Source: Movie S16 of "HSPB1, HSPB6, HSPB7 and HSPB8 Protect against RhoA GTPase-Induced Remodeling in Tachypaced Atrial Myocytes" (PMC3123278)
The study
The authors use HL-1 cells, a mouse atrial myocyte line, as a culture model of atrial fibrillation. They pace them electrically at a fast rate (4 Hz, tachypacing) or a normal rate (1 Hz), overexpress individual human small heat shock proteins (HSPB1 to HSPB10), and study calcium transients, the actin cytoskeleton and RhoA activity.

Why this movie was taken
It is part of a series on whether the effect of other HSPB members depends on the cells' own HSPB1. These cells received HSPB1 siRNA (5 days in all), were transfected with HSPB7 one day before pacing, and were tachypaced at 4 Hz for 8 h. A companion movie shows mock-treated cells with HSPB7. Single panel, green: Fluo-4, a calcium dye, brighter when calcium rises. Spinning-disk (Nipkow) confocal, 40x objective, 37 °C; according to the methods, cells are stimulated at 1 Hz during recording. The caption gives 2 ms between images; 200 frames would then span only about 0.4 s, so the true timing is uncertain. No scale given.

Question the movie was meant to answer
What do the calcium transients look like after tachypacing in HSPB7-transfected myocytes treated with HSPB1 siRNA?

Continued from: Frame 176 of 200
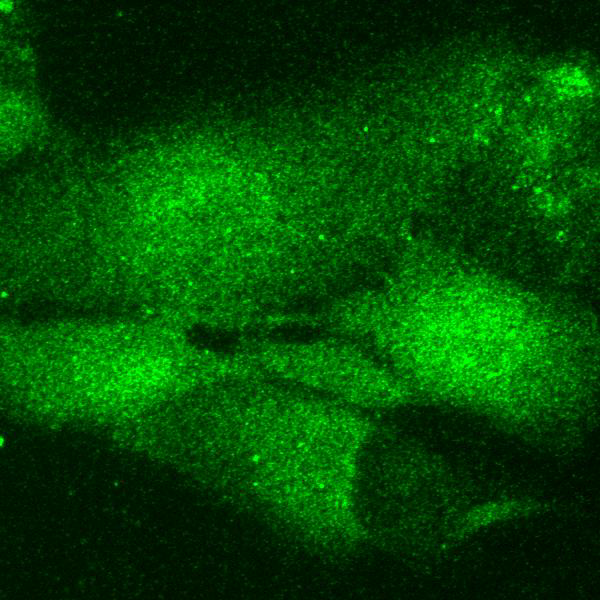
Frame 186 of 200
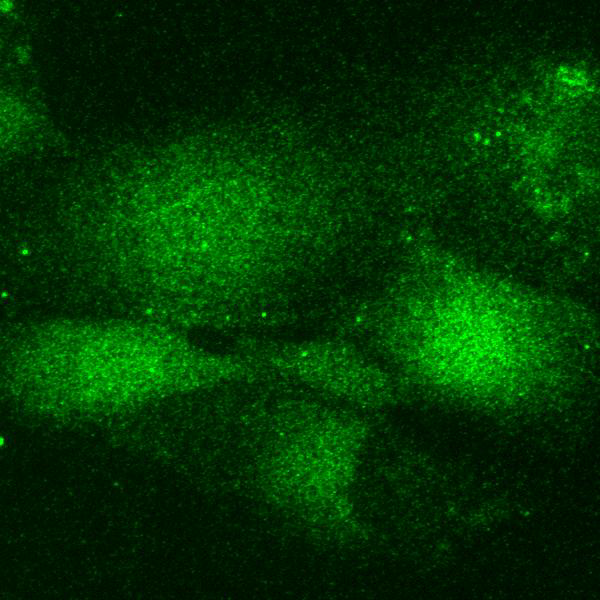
The myocytes crest on their sixth beat and turn to net calcium clearance, but different compartments turn at different times. Allowing for whole-field flicker, Fluo-4 is already falling in the flat cell's tapered corner and the large cell's thin extension by frames 179 to 181, while the right-hand neighbour stays at or near its brightest until about frame 183. They fit cytosolic calcium being removed, probably by SERCA and sodium-calcium exchange, while a nuclear pool is still filling or holding its calcium; slower clearance in that thicker cell could also contribute. The cell below is intermediate and turns at about frame 181.

The large cell's centre and the left-hand neighbour's bright patch even out into smoother zones, and the large cell's thin extension is nearly empty by frame 186. The slight brightening at frame 184 is within flicker, so no second release interrupts the decay. The edge cell's clumps persist as the signal around them drains, still fitting trapped dye. HSPB7's effect on amplitude remains untested.

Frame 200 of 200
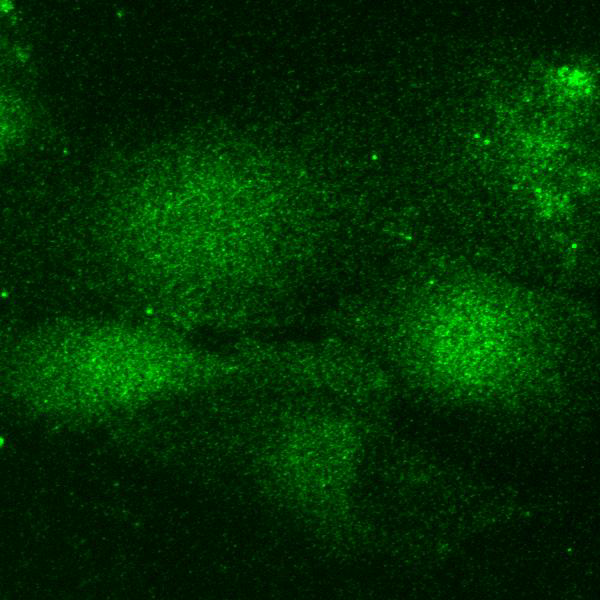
The myocytes end the movie in diastole, still drawing calcium down after their sixth beat. Fluo-4 falls in all the responding cells. The right-hand neighbour loses its tapering extension by about frame 195 and keeps a dimming, rounded centre, as a slowly emptying nuclear pool in a thick part of the cell would. The spindle cell and the cell below fade towards background as SERCA and sodium-calcium exchange probably finish the cytosol. Small rises at frames 188 and 193 are within flicker. The edge cell's clumps do not fade with the others, which again argues against bleaching.

Across six resolved upstrokes, these cells released calcium every 30 images, together and without visible extra beats or alternation; each cell's diastolic level and peak stayed within a few per cent of the same values, or about 10% at the group's edge. Tachypacing with HSPB1 siRNA and HSPB7 therefore left clear, regular transients, with Fluo-4 slightly more than doubling from diastole to crest in a typical part of the responding cells. No marker here shows which cells express HSPB7 or lost HSPB1, so whether HSPB7 preserved transient amplitude has to be judged against companion movies.

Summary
Each stimulus depolarises these HL-1 atrial myocytes. From other work, L-type calcium entry then triggers ryanodine-receptor release, and SERCA and sodium-calcium exchange clear the calcium. Fluo-4 shows the result as a fast rise and slower fall. The movie opens within a beat already under way, then shows six upstrokes, beginning at frames 25, 55, 85, 115, 145 and 175. They are 30 images apart, so if pacing is 1 Hz each image takes about 33 ms and the movie lasts about 6.7 s; the captioned 2 ms would imply some 16 beats per second, which is implausible. HL-1 clones can beat on their own at 1 to 1.5 Hz (PMC3938655), but five companion movies, from other cultures and treatments, show the same 30-image interval, which points to the stimulator.

All responding cells rise together. Thin cytoplasm crests 2-3 images after the upstroke begins and loses half its rise by 7-10 images (about 0.25-0.3 s); rounded centres, probably nuclear regions, hold their crest to 5-8 images and need 14-17 (about 0.5 s). No extra release, dropped beat, alternation or bleaching appears. One cell at the edge of the group keeps clumped dye and shows no clear response.

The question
After tachypacing, HSPB7-transfected myocytes given HSPB1 siRNA still produce clear, regular, near-synchronous calcium transients, with one release per interval. Frames 54 to 55 and 114 to 115 show the upstroke, frames 115 to 126 the crest and early decay, and frames 101 to 114 the shallow tail.

Amplitude looks largely preserved. In a typical part of the cells Fluo-4 rises about 2.3-fold from diastole to crest, against about 2.6-fold after normal pacing (Movie S1), 1.3-fold after tachypacing alone (S2), 1.8-fold after tachypacing with HSPB7 (S9), and 2.3-fold in mock-treated tachypaced cells with HSPB7 (S15). This fits HSPB7 protecting without much help from HSPB1, but does not prove it. Each condition is one field, Fluo-4 is not calibrated, and the choice of field and out-of-focus light affect the ratio. Nothing marks which cells express HSPB7, knockdown is not visible, and no movie shows tachypaced HSPB1-siRNA cells without an added HSPB.

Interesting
1. Calcium in the cell centre lags the cytosol. In the first image of each upstroke thin cytoplasm has made about 40-70% of its rise and the large cell's centre about a quarter; two to three images later they are level (frames 55-58, 115-118). The right-hand neighbour's centre still holds while thin cytoplasm falls (179-183). This suggests slow nuclear exchange, as reported in paced mouse ventricular myocytes (PMC4405540), which could affect calcium-dependent transcription. I am fairly confident of the lag, less so that the zone is the nucleus; thickness and blur contribute. A bright line beside the large cell's centre is present even at rest, so it is structure, perhaps a fold or nuclear edge, and not a release site. Test with a nuclear stain, line scans and a nucleus-targeted calcium indicator.

2. The flat cell is dim but does respond. Its tapered corner rises about four- to five-fold above a very low resting level at every beat, and its body gains a little, some of it possibly stray light from neighbours. It is probably thin or poorly loaded rather than weakly releasing. Test with a ratiometric dye, caffeine-evoked release and an HSPB7 tag.

3. The edge cell's clumps stay in place throughout and do not follow the beats; only diffuse signal over and beside them rises, probably from the large cell's thin extension. Dye trapped in organelles of a stressed or dying cell is likely but unproven. Test with mitochondrial and lysosomal markers and a viability dye, comparing how often such cells occur with and without pacing or siRNA.

